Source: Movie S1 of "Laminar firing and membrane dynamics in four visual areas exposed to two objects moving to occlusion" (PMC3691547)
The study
The authors image voltage-sensitive dye over the left visual cortex (areas 17, 18, 19, 21) of anaesthetised, paralysed adult female ferrets, and record spiking, while bars move on a screen.

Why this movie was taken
It shows one animal. A: the two-bar stimulus; white 1 x 2 degree bars start 10.5 degrees above and below centre, move at 25.4 degrees/s, abut at 392 ms, fully overlap at 412 ms, then separate. Green text is ms from motion start. B: dye signal (population membrane potential, upper layers) for two bars; scale -1.8 to 3.6 x 10^-4, yellow and above significant (p < 0.01). C: estimated cortical position of a single downward bar if there were no delay. D: dye signal for a single downward bar, significant pixels only, normalised in space (0 to 1). Magenta dashes: area borders; numbers: areas. The paper's snapshots put lateral left, posterior up. 5 ms per frame; no cortical scale bar.

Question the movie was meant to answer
Where and when does the dye signal change across the four areas as two bars approach, overlap and separate, and how does a single bar's signal compare with its estimated undelayed position?

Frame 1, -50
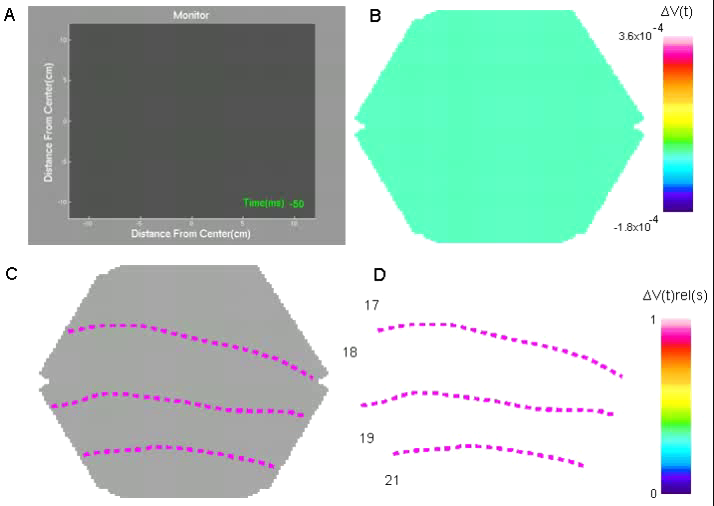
Four neighbouring visual areas lie under the dye: 17, 18, 19 and 21, running from posterior to anterior across the ferret's left hemisphere. Retinal signals reach them through the thalamus, and the areas exchange feedforward, feedback and horizontal connections. The dye sits in neuronal membranes, so its signal reports the summed membrane potential of upper-layer populations, largely synaptic input to dendrites, rather than spikes alone. Each area holds a map of visual space. In earlier ferret mapping, the vertical meridian falls near the 17/18 and 19/21 borders, with upper field lateral and lower field medial, so bars moving vertically should drive activity along these borders, from opposite ends when there are two.

The experiment asks how these maps follow approaching objects despite conduction and synaptic delays, and what happens when two representations meet at occlusion.

At 50 ms before motion the cortex is at baseline. The monitor is blank, the dye signal is uniform near zero, and no single-bar pixel is significant. This probably does not mean silence: anaesthetised cortex has ongoing synaptic activity, but signals of this size are usually averaged and referenced to baseline, which would flatten anything not locked to the stimulus.

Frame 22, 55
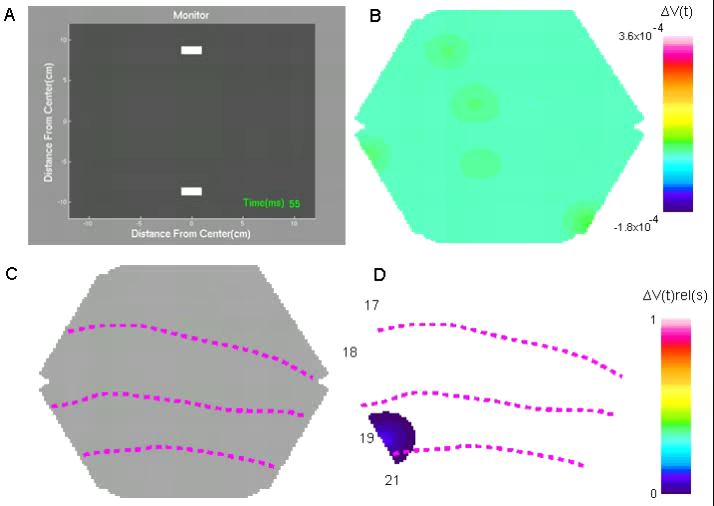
Retinal input from the newly visible bars is probably just reaching cortex. By 55 ms each bar has moved only about 1.4 degrees, yet the single downward bar already evokes a significant depolarisation at the lateral edge of area 19, reaching the 19/21 border. That suits the upper-field end of the map. The response is cut off by the edge of the imaged cortex, so its centre may lie outside. The undelayed estimate still marks no position in view, perhaps for the same reason, so lag cannot yet be judged.

With two bars, areas 17, 18 and 19 show only weak, non-significant patches. Those in 17 and 18 were present by 20 ms, probably too early for a visual response, so ongoing activity or noise is likelier. By 55 ms, faint signals also sit laterally near the 18/19 border and medially in 21. They could be the first inputs from the upper and lower bars, but neither is significant yet.

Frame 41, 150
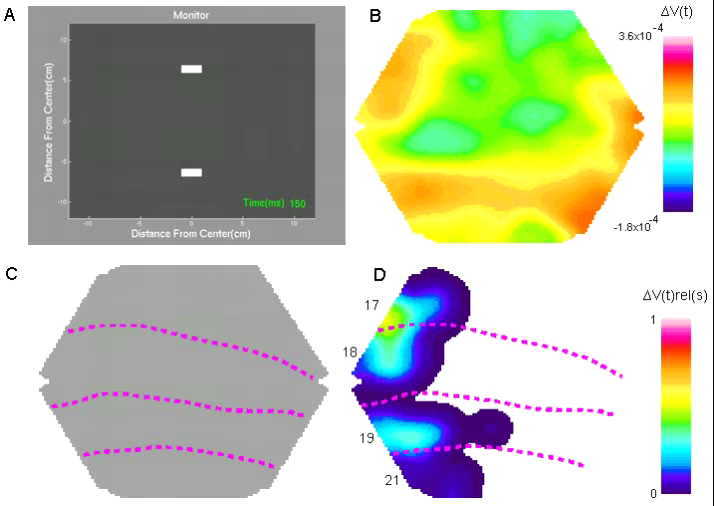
The bars now drive sustained depolarisation at both ends of the visual maps. The single bar's small patch in lateral 19, at times over the 19/21 border, is present in every frame from 55 to 100 ms, so weak early input is likelier than noise. Lateral 17 joins at 100 ms, and the response grows to 150 ms, peaking at the 17/18 border with a second focus in 19, and extending into 18 and 21. Area 19 thus becomes significant first, though 17 then grows faster, so parallel thalamic and corticocortical input fits better than a strict relay from 17.

With two bars, the medial ends of 19 and 21 rise by about 100 ms and the lateral foci by 120 ms. Central 19 and 21 reach significance by about 130 ms, joining both ends into a band along the 19/21 border while central 17 and 18 do not, with the bars still about 7 degrees from centre. Large receptive fields, horizontal axons and feedback probably carry this spread, possibly without spiking. The undelayed estimate remains out of view, so lag is still unmeasurable.

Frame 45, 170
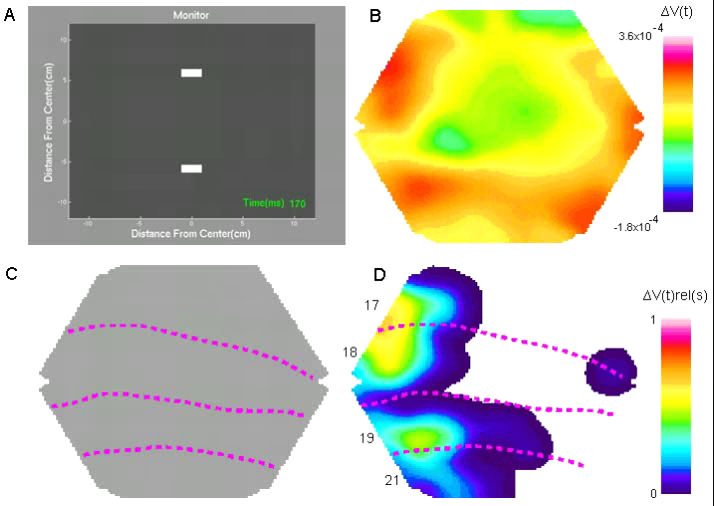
The upper-layer populations already engaged are depolarising further while their peaks hardly travel, as expected if synaptic input is still building faster than the representation moves: each bar covers only about 0.5 degrees in these 20 ms. The single bar's response strengthens at the lateral 17/18 border, lengthening into 18, and in 19 near the 19/21 border. In 19/21 its significant edge also spreads medially, along the bar's future path. Horizontal and feedback axons could carry this, though a growing response also crosses threshold farther out.

At 170 ms, weak significant depolarisation appears at the medial end of the 17/18 border, where the lower bar drives a focus in the two-bar condition. This could be feedback ahead of the bar, but one frame cannot exclude noise.

With two bars, all four foci persist and the lateral ones strengthen most. Significant depolarisation closes in on the central, less active zone, now mainly within 18 and at the 18/19 border.

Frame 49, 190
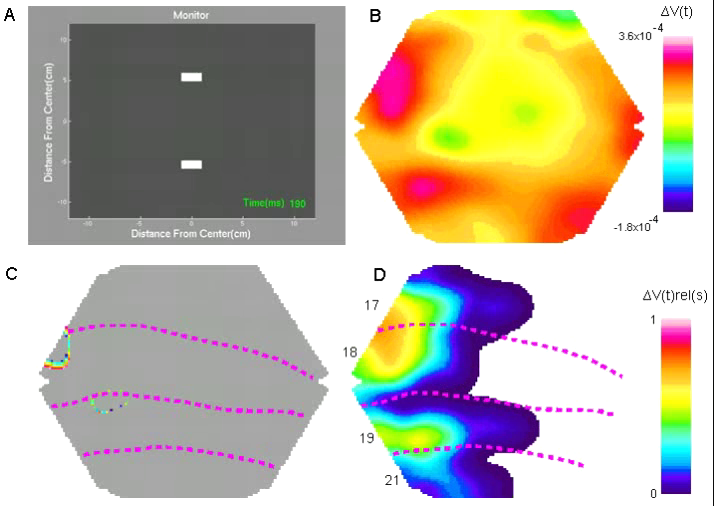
Depolarisation now reaches the centre of the 17/18 maps, later than the centre of 19 and 21. With two bars, all four foci strengthen over 20 ms with little travel, while central 17 becomes significant near 175 ms and most of central 18 around 190 ms, except for small islands in 18 and at the 18/19 border. That is 45-60 ms after central 19/21. The bars are still about 5.7 degrees from centre, so this is probably subthreshold. The order is the reverse of a relay from 17 and fits feedback from 19/21, but the gap also closes from the map ends and from 17, so horizontal spread probably adds to it.

The single bar's medial 17/18 patch was gone 5 ms later, so its origin stays open. Its medial spread in 19/21 has slightly retreated, while a weak lobe extends medially in 17 from 180 ms and persists.

The undelayed estimate now enters laterally in 18 and near the 18/19 border. The measured peaks lie at similar mediolateral positions, though the area 19 focus sits nearer 21. No trailing is evident yet, but the cropped edge and broad responses make this a weak test of lag.

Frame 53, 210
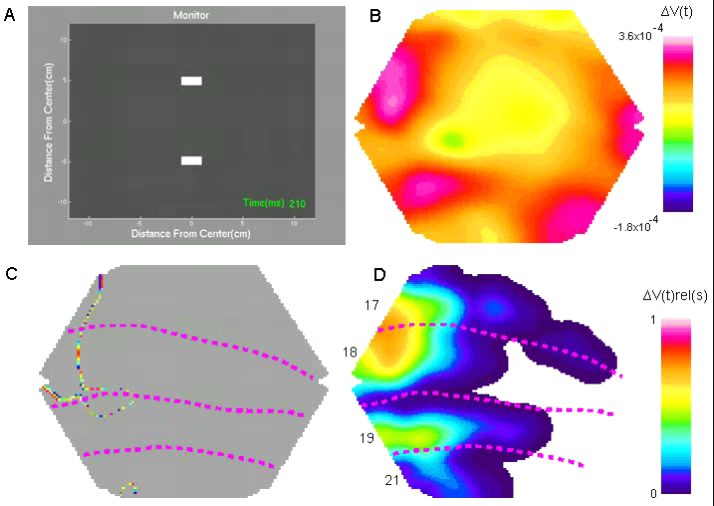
The lateral populations carrying the single bar are still depolarising in place, but upper-layer cells well ahead of it along the 17/18 border now become significantly active. A bulge crosses this border, a separate patch follows farther medially, and the two are joined by 210 ms in a strip nearly reaching the medial end. The strip follows the vertical-meridian representation, the bar's future path. Because the far patch starts detached, feedback, probably from 19/21, fits better than a simple horizontal wave from the lateral peak, although a broad weak rise crossing threshold unevenly would look similar. It recurs near the 170 ms patch, so noise is less likely. Earlier single-bar work described depolarisation up to 8 degrees ahead of the mapped object, with cells firing ahead of it 140-220 ms after motion onset (PMC4987378).

The undelayed estimate moves medially across 17 and 18 to reach or slightly pass the nearly stationary peak, so a lag may be starting.

With two bars, all four foci strengthen. The island within 18 reaches significance last, leaving only the one at the 18/19 border, with the bars still about 5.2 degrees from centre.

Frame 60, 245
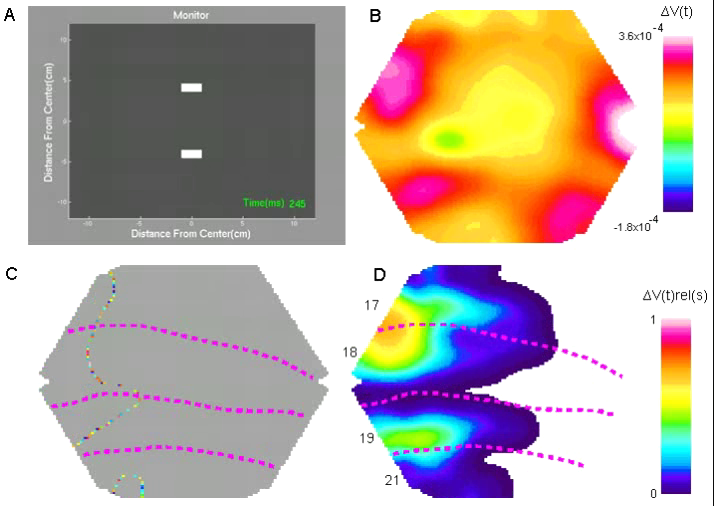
The upper-layer populations now respond unevenly. Depolarisation from the lower bar keeps building at the medial 17/18 border, reaching the top of the scale by 230 ms, while both 19/21 foci level off or weaken slightly and lateral 17 barely changes. The medial peak meets the imaging edge, so part of its growth may be the lower bar's representation entering view. The central zone gains little, and the low-signal island at the 18/19 border persists, with the bars still about 4.3 degrees from centre.

With one bar, the weak focus in 17 fuses with the lateral response into a graded medial arm, probably thalamic drive to the next map positions plus horizontal spread. The strip farther ahead lasts until 235 ms and then retracts, so it was transient or near threshold, not an advancing wave; a feedback origin remains unproven.

In 17 and 18 the undelayed estimate now lies medial to the stationary main peak, consistent with an emerging lag. In 19 they still roughly overlap.

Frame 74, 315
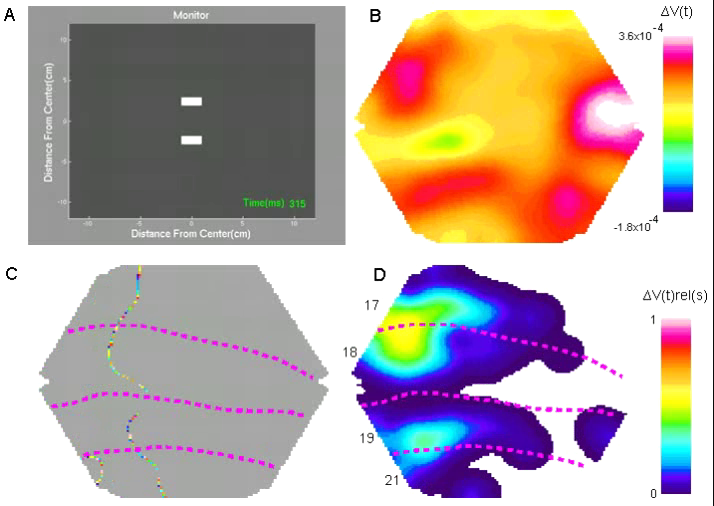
The upper-layer populations now begin to pass activity along the maps. With two bars, now about 2.5 degrees from centre, the lateral 17 focus weakens and shifts medially, the lateral 19/21 focus stretches medially into a band, and the medial foci edge laterally. Cells behind the bars are probably losing drive as the next map positions gain it. The medial 17/18 response dips slightly until about 280 ms, then strengthens and enlarges inward, so its decline was brief. Central 17/18 depolarises further, while the 18/19 low widens laterally.

The single bar's peaks weaken and move medially off the imaging edge. The undelayed estimate leads them in 17/18 and now in 19 too, so a lag appears in both.

Ahead of the bar, the weak 17/18 strip returns, retracts and partly regrows. A separate patch in medial 19 lasts from 250 ms, making purely random noise less likely there; feedback or weak long-range input could sustain it, but the order of onsets does not show which area leads.

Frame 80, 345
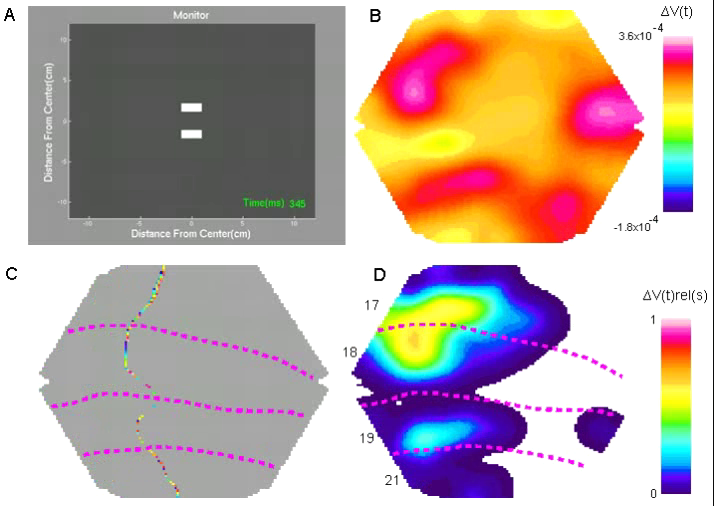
Upper-layer populations are now transferring drive to the next map positions, unevenly across areas. With two bars, about 1.7 degrees from centre, the lateral 17/18 focus strengthens and grows an arm medially into 17, and the lateral 19/21 band strengthens as its peak shifts medially. Both probably reflect fresh input to positions the upper bar is reaching. The medial 17/18 focus falls from the top of the scale and its peak edges laterally, probably because cells behind the lower bar lose drive; adaptation or inhibition could contribute. The medial 19/21 focus holds until about 335 ms and then eases slightly, while the 18/19 low partly fills.

The single bar's response intensifies in 17 and 18, its arm in 17 lengthening. This arm now reaches roughly the undelayed estimate, while the peaks in 18 and 19 trail it, so the lag for 17/18 as a whole does not hold in 17. Ahead of the bar, the weak 17/18 strip disappears by 330 ms, but the main front regrows more broadly. The medial 19 patch persists, slightly smaller.

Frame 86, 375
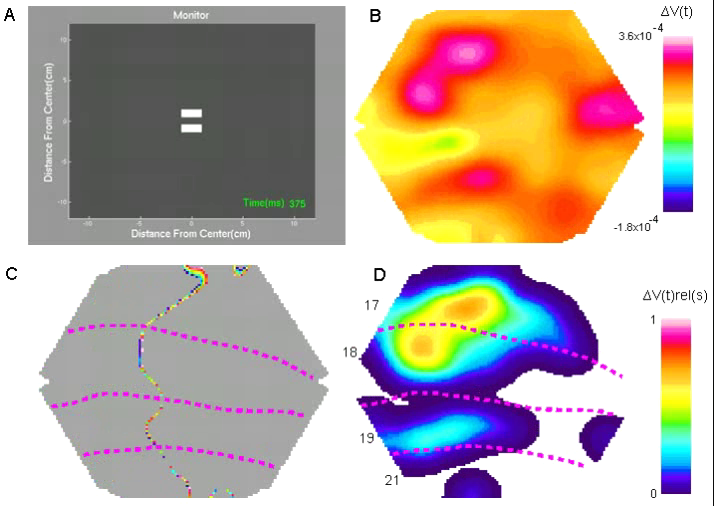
The upper-layer populations of areas 17 and 18 now form separate peaks. In both conditions the arm in 17 strengthens into its own focus and shifts medially, while the 18 focus moves little. Each map is probably receiving its own drive, rather than one wave crossing the border.

With two bars, now about 1 degree from centre, the lateral 19/21 band contracts to its medial end, as cells behind the upper bar probably lose drive. The medial 19/21 and medial 17/18 foci both weaken modestly, probably for the same reason behind the lower bar. The 18/19 low deepens and lengthens but still reads slightly above baseline; reduced excitation or some inhibition could explain it.

For the single bar, the peak in 17 sits near the undelayed estimate, that in 19 keeps trailing by about the same distance, and that in 18 lags further, so delay differs between areas. The 17/18 front advances medially again. The medial 19 patch vanishes and returns, suggesting near-threshold activity.

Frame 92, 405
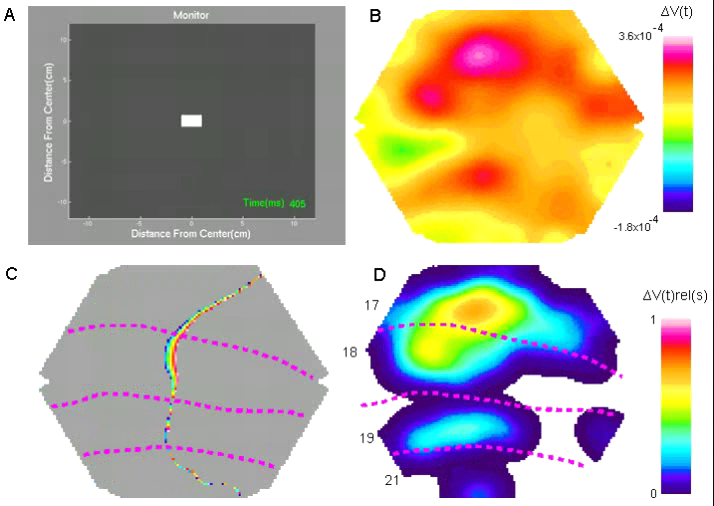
The upper-layer populations now lose drive behind the bars. They overlap on the retina from 392 ms, but with conduction and synaptic delays cortex is probably still responding to separate bars. With two bars, the medial 17/18 focus falls sharply and the 18 and lateral 19/21 foci shrink, while the 17 focus stays strong and drifts medially. The 18/19 low deepens at its lateral edge. Lost excitation, adaptation or inhibition could each contribute, and earlier work reports local balance tipping toward inhibition ahead of occlusion (PMC5360108), but nothing here drops below baseline.

The single bar's focus in 18 also weakens. In 19 the peak shifts medially and starts to close on the undelayed estimate as its lateral edge loses significance, whereas the estimate now leads the peaks in both 17 and 18, so the match in 17 was brief. The front along the 17/18 border reaches almost its medial end, and a stronger inner contour advances too, favouring real depolarisation ahead of the bar over threshold flicker. The medial 19 patch enlarges and the 21 patch fuses with 19, which fits feedback without showing which area leads.

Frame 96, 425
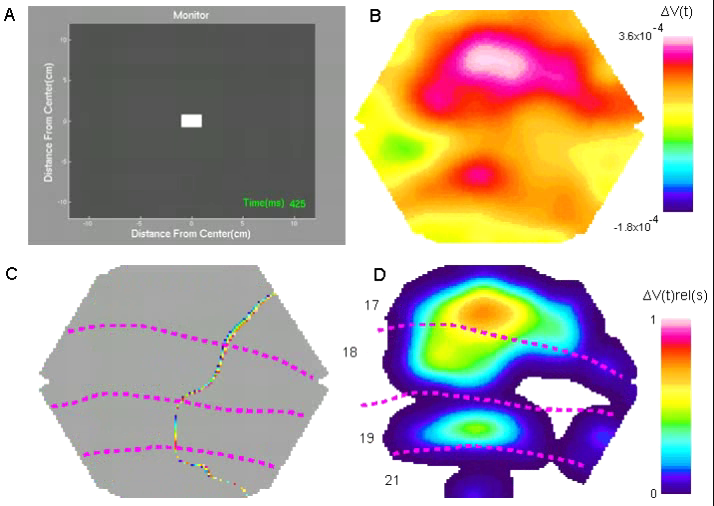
Upper-layer populations between the two bars' earlier representations now depolarise strongly. With two bars, which fully overlap at 412 ms, the focus in 17 reaches the top of the scale while strong activity fills in medially along the 17/18 border, joining the remaining 18 and medial foci into one band. Converging, delayed input from both bars probably sums with horizontal and feedback input here, but the single bar's response also has a medial arm, so the bridge need not require two bars. The central 19/21 focus regains a little strength, and the 18/19 low dips briefly, then partly fills.

The single bar's peak in 19 becomes compact and stronger close behind the undelayed estimate. In 17 and 18 the estimate moves on much faster than the peaks, widening their lag. Ahead of the bar, weak activity now spans the medial 17/18 border and joins the medial 19 patch, which has fused with the main 19 response, leaving a non-significant island in medial 18. Simultaneous involvement of several areas favours corticocortical input, without showing its direction.

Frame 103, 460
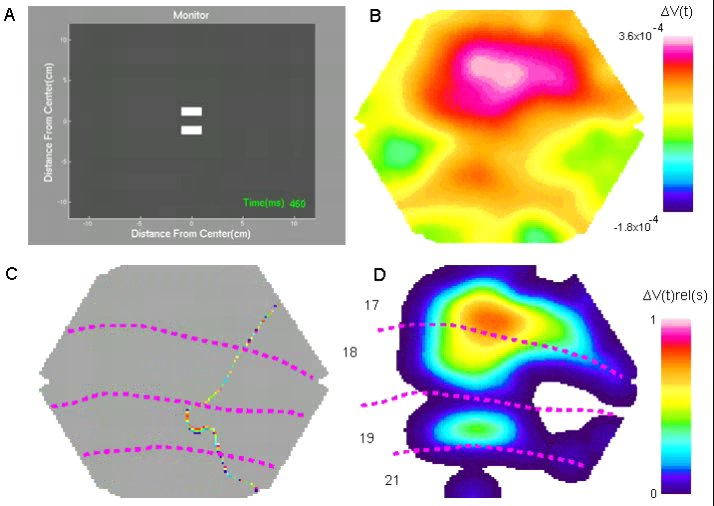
Upper-layer populations of 17 and 18 now merge their inputs into one peak at the 17/18 border, while surrounding cortex loses drive. With two bars, depolarisation exceeds the top of the scale at about 430-450 ms, then eases as its peak drifts from 17 to the border and the separate 18 focus and medial end fade. The merged peak lies roughly where the single-bar estimate crossed this border as that bar passed screen centre, so it probably marks the centre of view. Although the bars have parted again (since about 432 ms), cortex holds one central response, probably still driven by their delayed convergence.

The 19 focus fades, and lows at both ends of the 18/19 border and in 21 fall to non-significance near baseline. Withdrawn excitation would suffice, with inhibition possible.

The single bar's 17 and 18 foci also fuse at the border, so fusion is not specific to occlusion. Their medial arm strengthens but still lags. The peak in 19 weakens as the estimate moves ahead. The medial link between 18 and 19 opens by 430 ms and the medial 19 patch fades, so joint activity there sits near threshold.

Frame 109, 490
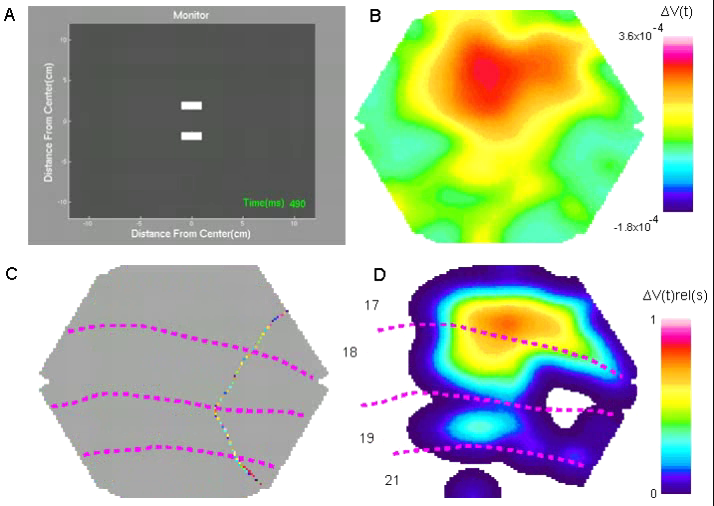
The upper-layer populations lose drive almost everywhere in the two-bar condition. The peak at the 17/18 border falls steadily over 30 ms, the central 19 focus disappears, and most of 19 and 21 drops to non-significance near baseline. All four areas fall together, so this is a network-wide loss, more than cells behind each bar losing input. In earlier work, single bars crossing the centre of view also turned net excitation into net inhibition there at about 450 ms (PMC5360108), so occlusion need not be the cause. One response remains, with a medial lobe, although the bars are now about 2 degrees from centre, a distance at which approaching bars drove separate foci. Each departing bar crosses positions the other has just excited, so adaptation or lingering inhibition may blunt the response.

The single bar's 17/18 peak instead grows until about 480 ms, eases slightly and edges medially, while the medial arm strengthens and widens, consistent with drive to fresh positions. The undelayed estimate still leads the peaks, clearly in 19 too, whose focus fades. Medial 18 and 19 reconnect by 465 ms and the non-significant island shrinks, so joint corticocortical input remains possible.

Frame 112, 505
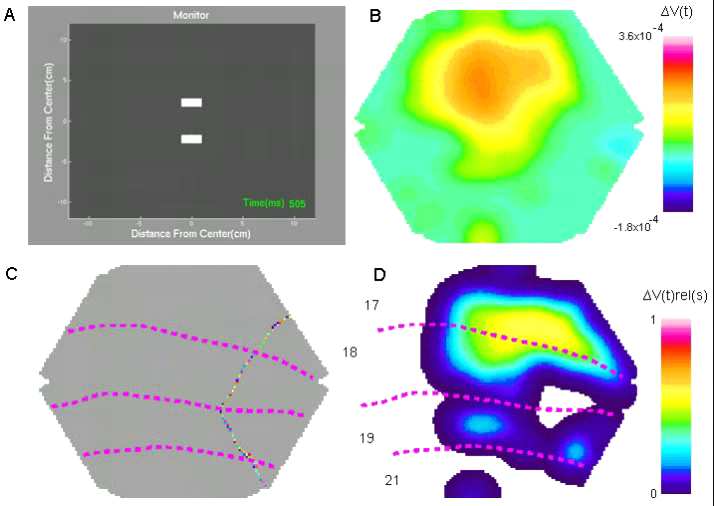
The upper-layer populations now lose drive in both conditions, so decline is not specific to crossing bars, although the two-bar response fell first. The single bar's 17/18 response weakens over 15 ms, mostly laterally and in 18, leaving its maximum in 17 and farther medial. Cells behind the bar are probably losing input faster than cells ahead gain it, and the peak still trails the undelayed estimate.

Area 19 behaves differently: its old focus shrinks almost in place while a separate medial one, faint at 490 ms, strengthens beside the 19/21 border, close to the estimate. Drive thus seems to jump between map positions; fresh thalamic or corticocortical input could do this. The non-significant island between 18 and 19 widens.

With two bars, now 2.4 degrees from centre, the 17/18 response falls further without splitting, and 19 and 21 settle near baseline with no comparable new focus. A small patch of medial 18, where the lower bar drove strong depolarisation earlier, now reads slightly below baseline, about -0.3 x 10^-4. That fits adaptation or inhibition on recently crossed positions, though lost background excitation would look the same.

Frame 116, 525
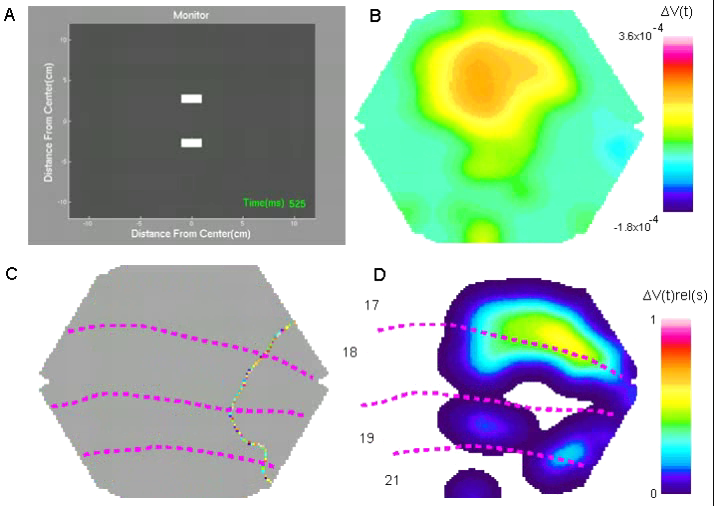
The single bar's upper-layer populations keep handing depolarisation to medial map positions. At the 17/18 border, cells behind the bar lose drive and the response's lateral edge retracts, while its peak slides medially along the border and its gap to the undelayed estimate narrows. Cells at the medial end gain a little, probably from fresh thalamic input plus horizontal spread.

Area 19 supports the jump suggested earlier: the old focus fades almost in place while the medial one strengthens and widens along the 19/21 border, near the estimate, with no peak travelling between. The significant bridge between them thins and breaks briefly, and the non-significant island widens laterally in 18.

With two bars, now about 2.9 degrees from centre, the 17/18 peak weakens slightly, then holds in place without splitting, as significance withdraws from the arm into 18. Cortex thus retains one central response. The patch in medial 18 persists at about -0.4 x 10^-4; adaptation or inhibition from the lower bar's earlier passage remains plausible, but so small a dip cannot prove inhibition.

